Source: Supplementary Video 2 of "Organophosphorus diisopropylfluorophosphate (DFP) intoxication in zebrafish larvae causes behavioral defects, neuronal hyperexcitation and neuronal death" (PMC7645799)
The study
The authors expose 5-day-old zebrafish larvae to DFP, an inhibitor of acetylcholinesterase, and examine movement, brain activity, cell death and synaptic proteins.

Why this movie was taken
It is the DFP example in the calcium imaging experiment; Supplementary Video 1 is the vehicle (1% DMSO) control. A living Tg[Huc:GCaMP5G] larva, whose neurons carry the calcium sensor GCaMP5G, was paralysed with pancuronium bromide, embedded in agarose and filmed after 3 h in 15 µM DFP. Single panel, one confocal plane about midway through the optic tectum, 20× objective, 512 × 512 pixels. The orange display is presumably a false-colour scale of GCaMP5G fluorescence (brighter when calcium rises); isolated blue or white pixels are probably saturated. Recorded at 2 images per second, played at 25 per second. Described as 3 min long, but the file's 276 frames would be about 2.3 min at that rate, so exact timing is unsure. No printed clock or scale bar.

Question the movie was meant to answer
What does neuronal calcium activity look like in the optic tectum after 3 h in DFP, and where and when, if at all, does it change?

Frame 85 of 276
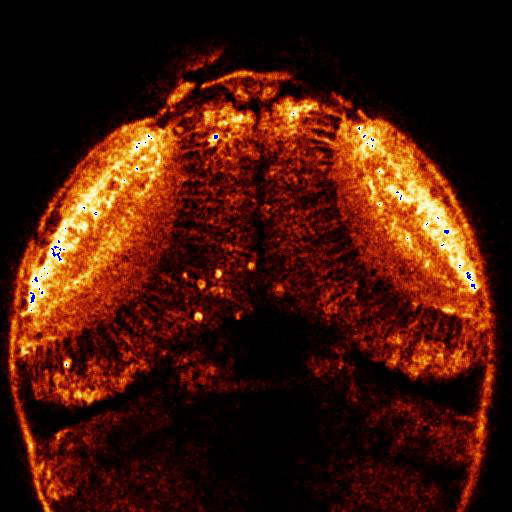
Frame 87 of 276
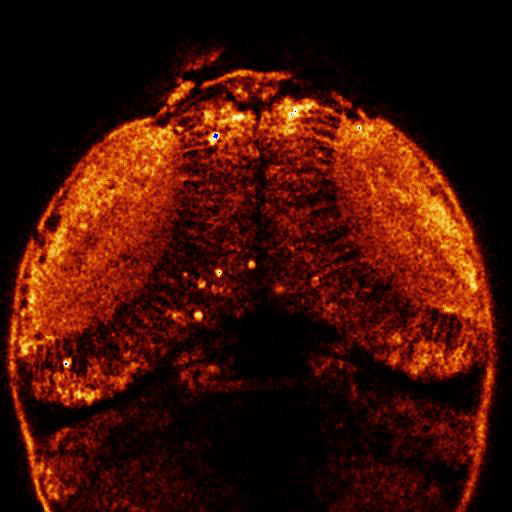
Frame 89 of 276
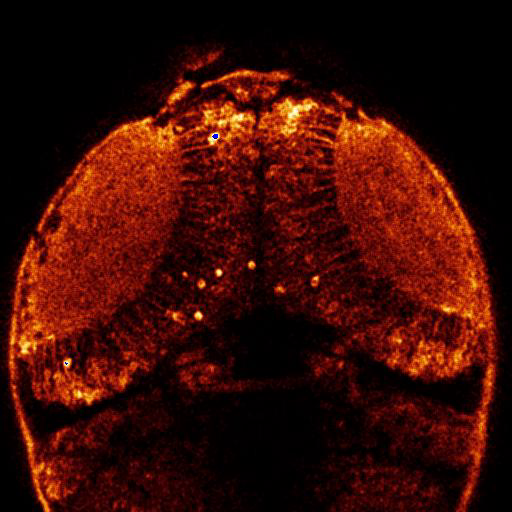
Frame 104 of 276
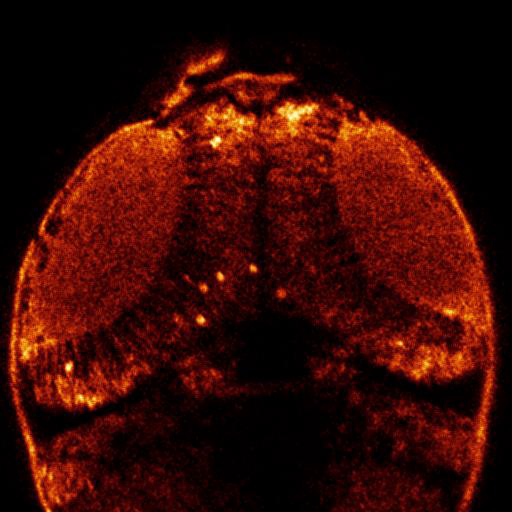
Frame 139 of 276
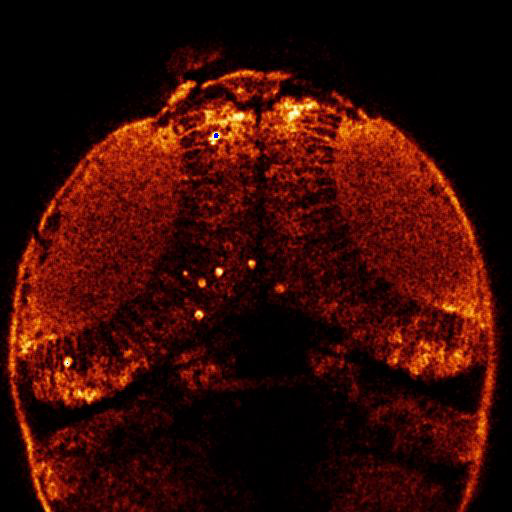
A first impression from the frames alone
Deeper neuropil band and cell bodies join only the larger volley, as if a threshold separates input from tectal output. Seen: at 85 a saturated superficial band is accompanied by a second, weaker band deeper in the neuropil, and many somata brighten. At 248 the superficial band returns at about a third of the size and looks granular, the deeper band is weak or absent, and somata do not clearly respond. The notes also measured slower decay of the deeper signal after 85. Inference: the superficial band may be mainly afferent terminals, while the deeper band reports tectal dendrites or recurrent activity that appears only when input exceeds a firing threshold held by inhibition. Saturation at 85 and the sensor's non-linearity could exaggerate the difference.

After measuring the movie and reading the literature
Deep band persists in weaker tectal volley
In one DFP-exposed zebrafish larva, the weaker of two large brain volleys still lights the deeper stripe of both tectal neuropils, but the innermost neuropil and the cell bodies respond two to three times less than in proportion, which two volleys cannot turn into proof of a threshold.

The reader claimed that in a DFP-exposed larva a large bilateral volley (frame 85) lights a superficial band, a deeper band and cell bodies, while a smaller one (248) lights only the superficial band, as though a threshold separated input from output. What is missing comes first: there are only two large volleys, in one larva, and one pan-neuronal sensor, so a threshold as cause is untested here.

The volleys are real: both neuropils brighten together, drift is below a pixel and no frame is duplicated. The superficial response at 248 is 0.41 (left) and 0.31 (right) of that at 85. The deeper band is not absent. It reaches 0.25 of its earlier size on both sides, and its shape is about seven times null scatter on 2 of 2 sides. It is faint, and a cruder comparison of band with neighbouring dark gap is not significant, which explains why it looked missing. A weak bilateral event in the vehicle movie also has signal at both depths. The deeper band is therefore not a thresholded output.

The other half of the observation stands. Innermost neuropil falls to 0.13-0.16 and the periventricular strip to 0.09-0.15. The cell layer shows 132 local peaks at 85 and 11 at 248, near the quiet-frame median of 9. Adding the frame-85 map at 0.25 or 0.30 scale to quiet frames yields 22 or 31, so proportional recruitment would have been seen. Somata are not wholly silent: as a group they still rise weakly. Display saturation touches about a tenth of superficial pixels at 85 and does not account for the order.

Superficial size alone does not predict recruitment. In 5 of 8 mainly local events, somata exceed the quiet-frame maximum with superficial signals of 2 to 9, whereas 248, at 34 to 42, gives null-level counts. Three of the eight do not, so this is not a rule. Such events resemble spontaneous tectal assemblies known to survive loss of the eyes, an inference. The shortfall at 248 may be supralinear spiking, the supralinear sensor or a different input mix.

The paper reports neuropil-dominated transients and Fig. 3d shows both bands, but it plots one trace per larva and, in the passages read, compares no layers. The nearest paper opened, on PTZ seizures, shows broad somatic recruitment in large events; only the depth comparison is left as new. Overall this is a graded, depth-dependent response with an unproved non-linearity.

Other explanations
1. One threshold gating deeper band and somata together, as proposed: about 3%. For: inner layers under-recruited. Against: deeper band present on 2 of 2 sides at 248 and in the weak vehicle event.
The next three concern why innermost neuropil and somata fall short; they may act together.
2. Non-linear tectal output, smooth or stepped: about 35%. For: 2-3-fold shortfall, 11 soma peaks against 22-31 expected. Against a fixed gate on superficial input: 5 of 8 local events recruit somata with far smaller superficial signal. Two volleys cannot separate step from slope.
3. GCaMP5G supralinearity with top-end saturation as main cause: about 25%. For: the sensor is supralinear (established knowledge). Against: depth order persists in amplitude-matched bins and in frames with little saturation. No correction for the sensor curve was possible.
4. Different input mix in the two volleys: about 25%. For: superficial ratios differ by side (0.41 vs 0.31). Not excluded.
5. Scattered or out-of-focus light: below 10%. Against: a linear halo keeps one ratio; discrete somata light up.
6. Motion, focus or splice: below 2% at 85 and 248.

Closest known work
Nearest opened: PMC6424556 (passages): PTZ and 4-AP in larval zebrafish with neuropil and periventricular tectal imaging; ictal-like events involve over 90% of neurons in view and interictal ensembles are sparser. Same: large events recruit somata broadly. Differs: other drugs; no neuropil sublayers in passages read. Left as new: only the depth-by-depth comparison of two DFP volleys in one larva.
PMC5025778 (opened): HuC:GCaMP5 neuropil waves at 3 dpf sweep from anterior and activate tectal neurons; earlier age, sweeping.
PMC6021757 (opened): compact spontaneous tectal assemblies, persisting after enucleation; likely kind for 193, 222, 275.
PMC6557330 (opened): isthmic cholinergic axons to superficial laminae ipsilaterally and deeper laminae bilaterally; candidate input, untested here.
PMC6829503 and PMC9332153 (opened): same laboratory; no layer analysis in passages found.
PMC3243732 (tectal inhibition and neuropil depth): could not be opened, a lead from memory. PMC7886788, PMC6884480: abstract openings only.

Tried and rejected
Deeper band absent at 248: rejected by profile and shape tests, although the block-wise peak-minus-trough test was not significant. Colour mapping: plain luma gives the same order. Low power for somata: tested with scaled maps. Motion: the 266-267 soma counts (58-68) are motion artefacts and were not used. Slower deep decay: clear only in the periventricular strip, slight in the innermost zone. Local events always recruiting somata: rejected, 3 of 8 do not exceed the null maximum. The left side after 248 is contaminated by an anterior focal event at 250. Weak events at 54 and 58 show superficial and deeper signal but soma counts within the null; they are too small to test a threshold.

